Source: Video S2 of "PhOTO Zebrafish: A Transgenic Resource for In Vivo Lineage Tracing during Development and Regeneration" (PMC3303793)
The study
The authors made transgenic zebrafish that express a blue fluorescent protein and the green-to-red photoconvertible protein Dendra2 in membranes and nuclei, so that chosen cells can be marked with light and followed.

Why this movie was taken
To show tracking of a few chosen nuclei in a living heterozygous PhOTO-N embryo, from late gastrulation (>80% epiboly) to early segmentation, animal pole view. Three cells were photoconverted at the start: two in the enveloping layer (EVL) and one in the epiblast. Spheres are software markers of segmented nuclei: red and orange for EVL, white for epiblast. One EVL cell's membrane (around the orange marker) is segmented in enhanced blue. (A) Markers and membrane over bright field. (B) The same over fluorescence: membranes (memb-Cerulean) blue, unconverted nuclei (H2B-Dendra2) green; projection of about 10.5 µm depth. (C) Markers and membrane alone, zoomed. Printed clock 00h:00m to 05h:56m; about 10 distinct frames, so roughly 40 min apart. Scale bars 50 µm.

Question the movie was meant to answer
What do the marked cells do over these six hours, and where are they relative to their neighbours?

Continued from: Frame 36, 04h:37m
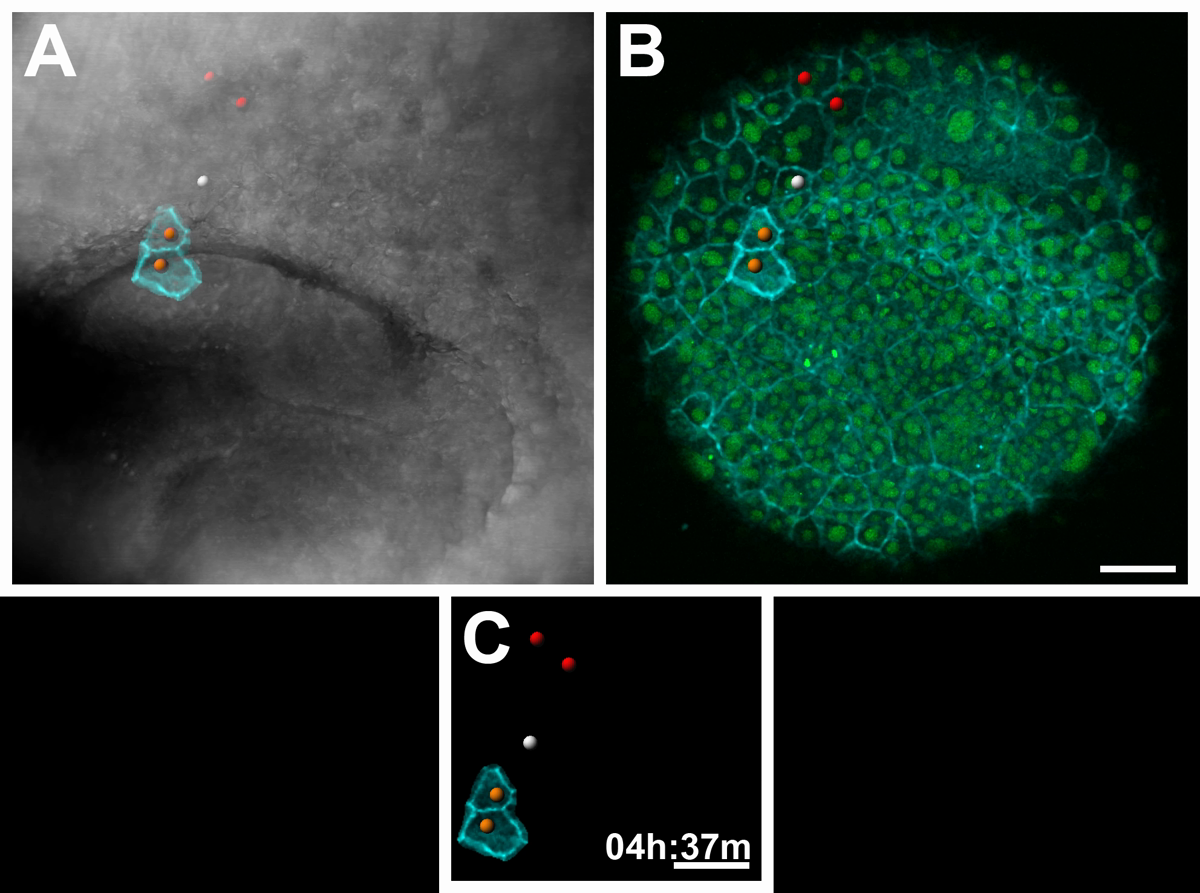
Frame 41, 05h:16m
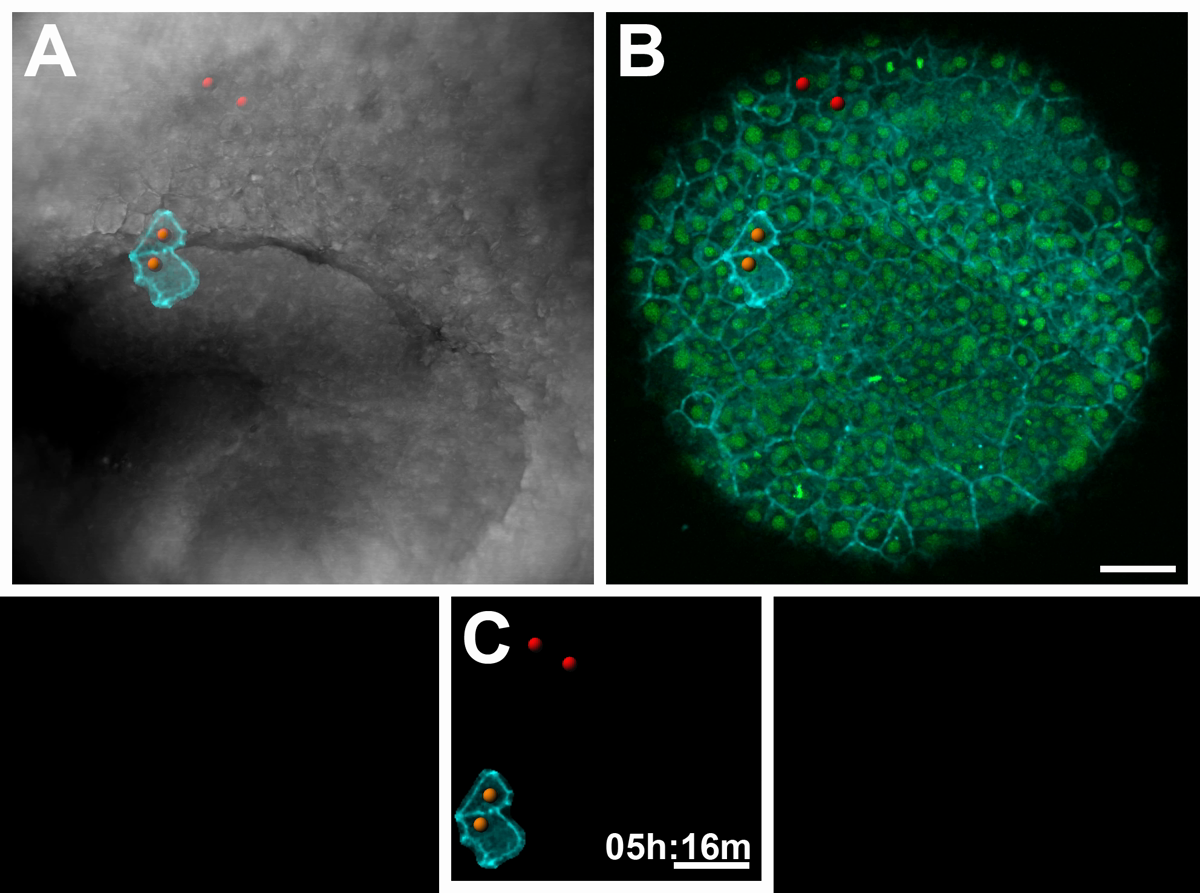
The EVL holds its arrangement while deep tissue fills in beneath it, but the marked epiblast lineage can no longer be followed. The last tracked daughter has lost its marker, so its fate is unknown; its photoconverted signal was already small and faint (Video S1), so it probably dropped below detection or left the imaged depth.

The red midpoint moves only about 2 µm, with the sisters still some 26 µm apart but their axis turned roughly 10°. The orange midpoint shifts about 4 µm. memb-Cerulean shows the orange shared border intact but more oblique and the farther daughter longer, with its nucleus off-centre near that border, probably because neighbours pull unevenly.

Small and medium nuclei now occupy much of the formerly sparse region, where deep cells have probably spread. Beside the orange pair the groove has narrowed and barely shifts, but the tissue's leading flank still advances about 10 µm, as fast as before, so anterior shaping continues.

Near the EVL margin, two parallel chromatin plates about 20 µm apart indicate late anaphase, probably in an EVL cell given that spacing. A bar-like plate nearer the centre suggests another metaphase.

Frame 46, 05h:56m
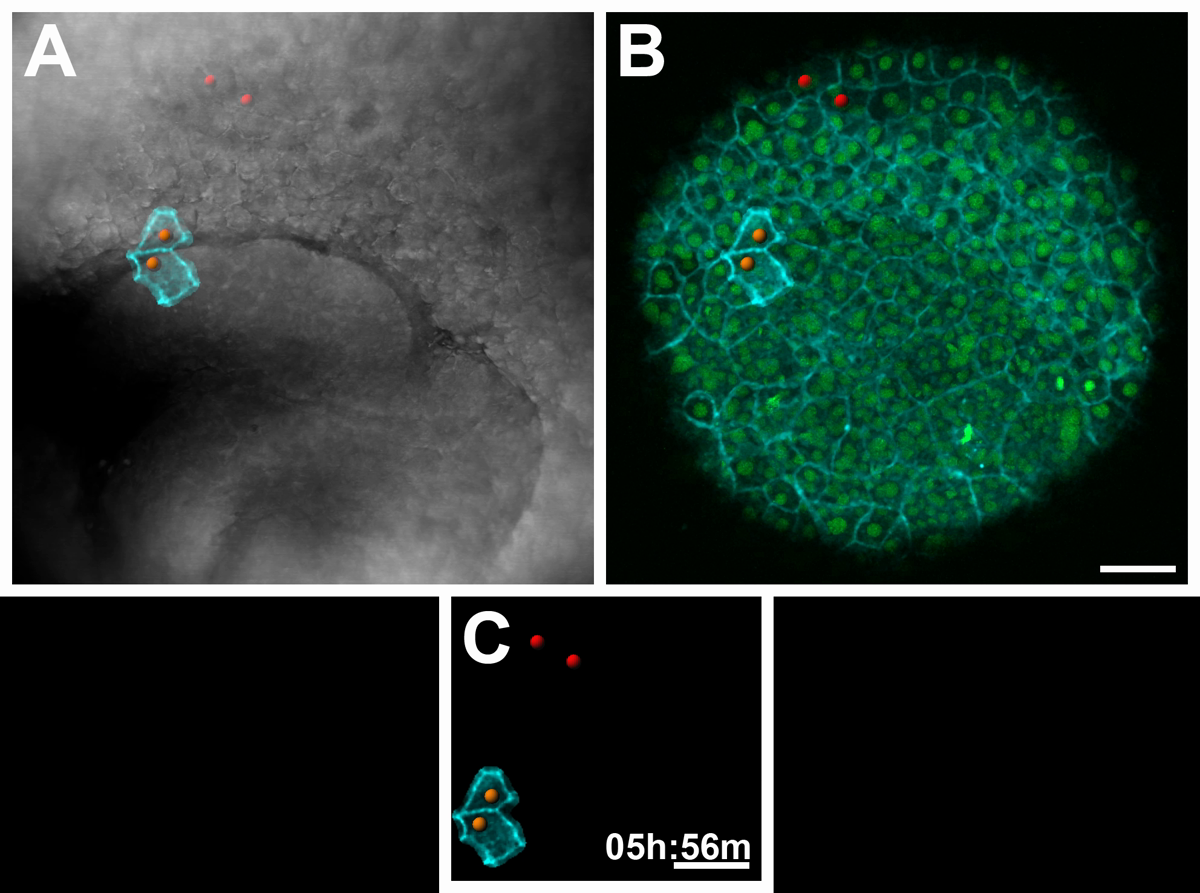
The EVL ends the movie almost where it began, while the deep tissue beneath is still being shaped. The two marked EVL families remain about 116 µm apart, against 112 µm at the start, even though each divided and the epiblast lineage slid away below. The red midpoint moves only about 3 µm, and the orange midpoint hardly at all.

memb-Cerulean shows the orange sisters' shared border levelling slightly and the farther daughter's outline becoming more angular. This suggests small adjustments of junctional tension without separation of the sisters.

Near the EVL margin, two compact chromatin masses about 20 µm apart indicate late anaphase or telophase, probably in an EVL cell. A spread cluster elsewhere suggests prometaphase; a brighter, irregular clump could be mitotic or dying.

Beneath, the outer lobe's flank advances roughly 10 µm and a crease sets off the inner lobe more sharply, consistent with continued forebrain or optic shaping. EVL polygons are clearer over the centre, perhaps because the imaged depth shifted.

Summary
Near the end of gastrulation, the embryo has two layers that behave differently. The EVL is a junction-bound squamous sheet, and the deep cells beneath it rearrange and flow. Between 00h:00m and 00h:40m both marked EVL cells divided, the red one probably first. The orange daughters were at first rounded and covered about a quarter less area than their mother; by 01h:59m they had re-flattened to about her area, and they kept one shared border to 05h:56m. The epiblast cell was dividing around 01h:19m. Its daughters separated, then moved together toward the dense anterior tissue. They slowed by 03h:18m and turned sideways by 03h:57m, when one passed beneath an EVL daughter in projection. Their midpoint had moved about 76 µm by 03h:18m. The red and orange midpoints ended only about 7 and 4 µm from where they began.

Meanwhile a curved tissue front advanced quickly at first (about 40 µm per interval), then slowed to about 10 µm per interval from 04h:37m to the end. Creases defined rounded lobes, probably forebrain or optic primordia, and deep cells filled the sparse region. Convergence and axis shaping probably drove the flow.

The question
Each marked cell divided once within view. The EVL sisters stayed close together; the two EVL families were about 112 µm apart at the start and 116 µm at the end. The epiblast lineage, which began only about 16 µm from the red EVL cell, lay about 84 µm from the red pair by 03h:18m, so it changed its overlying neighbours. The frames at 00h:00m, 01h:19m and 03h:18m show this best.

The movie answers the question clearly for the EVL pairs but only partly for the epiblast. One daughter was lost by 04h:37m and the other by 05h:16m, so their fates are unknown; their photoconverted signal had been fading steadily (Video S1), so loss of label is a more likely reason than death. Continuous sister contact is visible only for the orange pair, and three cells cannot represent whole layers.

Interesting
1. The orange sisters stay unequal, the farther one larger, while together covering about the mother's original area, roughly a tenth more at the end. The EVL may divide with little growth and settle its shapes through junctional tension. I am moderately confident of the shapes and unsure of the cause. Measure areas and volumes in many families, and cut single junctions with a laser to compare recoil.

2. The epiblast path turns around 03h:57m as the front approaches. Local tissue flow may redirect these cells, or they may migrate actively. I am fairly sure of the turn in the daughter followed to 04h:37m, but not of its cause. Track many deep nuclei at shorter intervals, and compare embryos with impaired convergence, such as Wnt/PCP mutants.

3. Very large nuclei in the initially sparse region are mostly hidden by the end. They could be yolk syncytial nuclei covered by spreading deep cells, or large EVL nuclei. A chromosome cluster about 20 µm across at 03h:57m shows that the region also holds large dividing cells, and an outlined EVL cell at 00h:00m holds a three-armed chromatin figure of similar size, so large, perhaps polyploid, EVL cells are plausible. My confidence is low. Full-depth stacks with separate EVL and yolk syncytial markers, and DNA-content measurements, would decide.

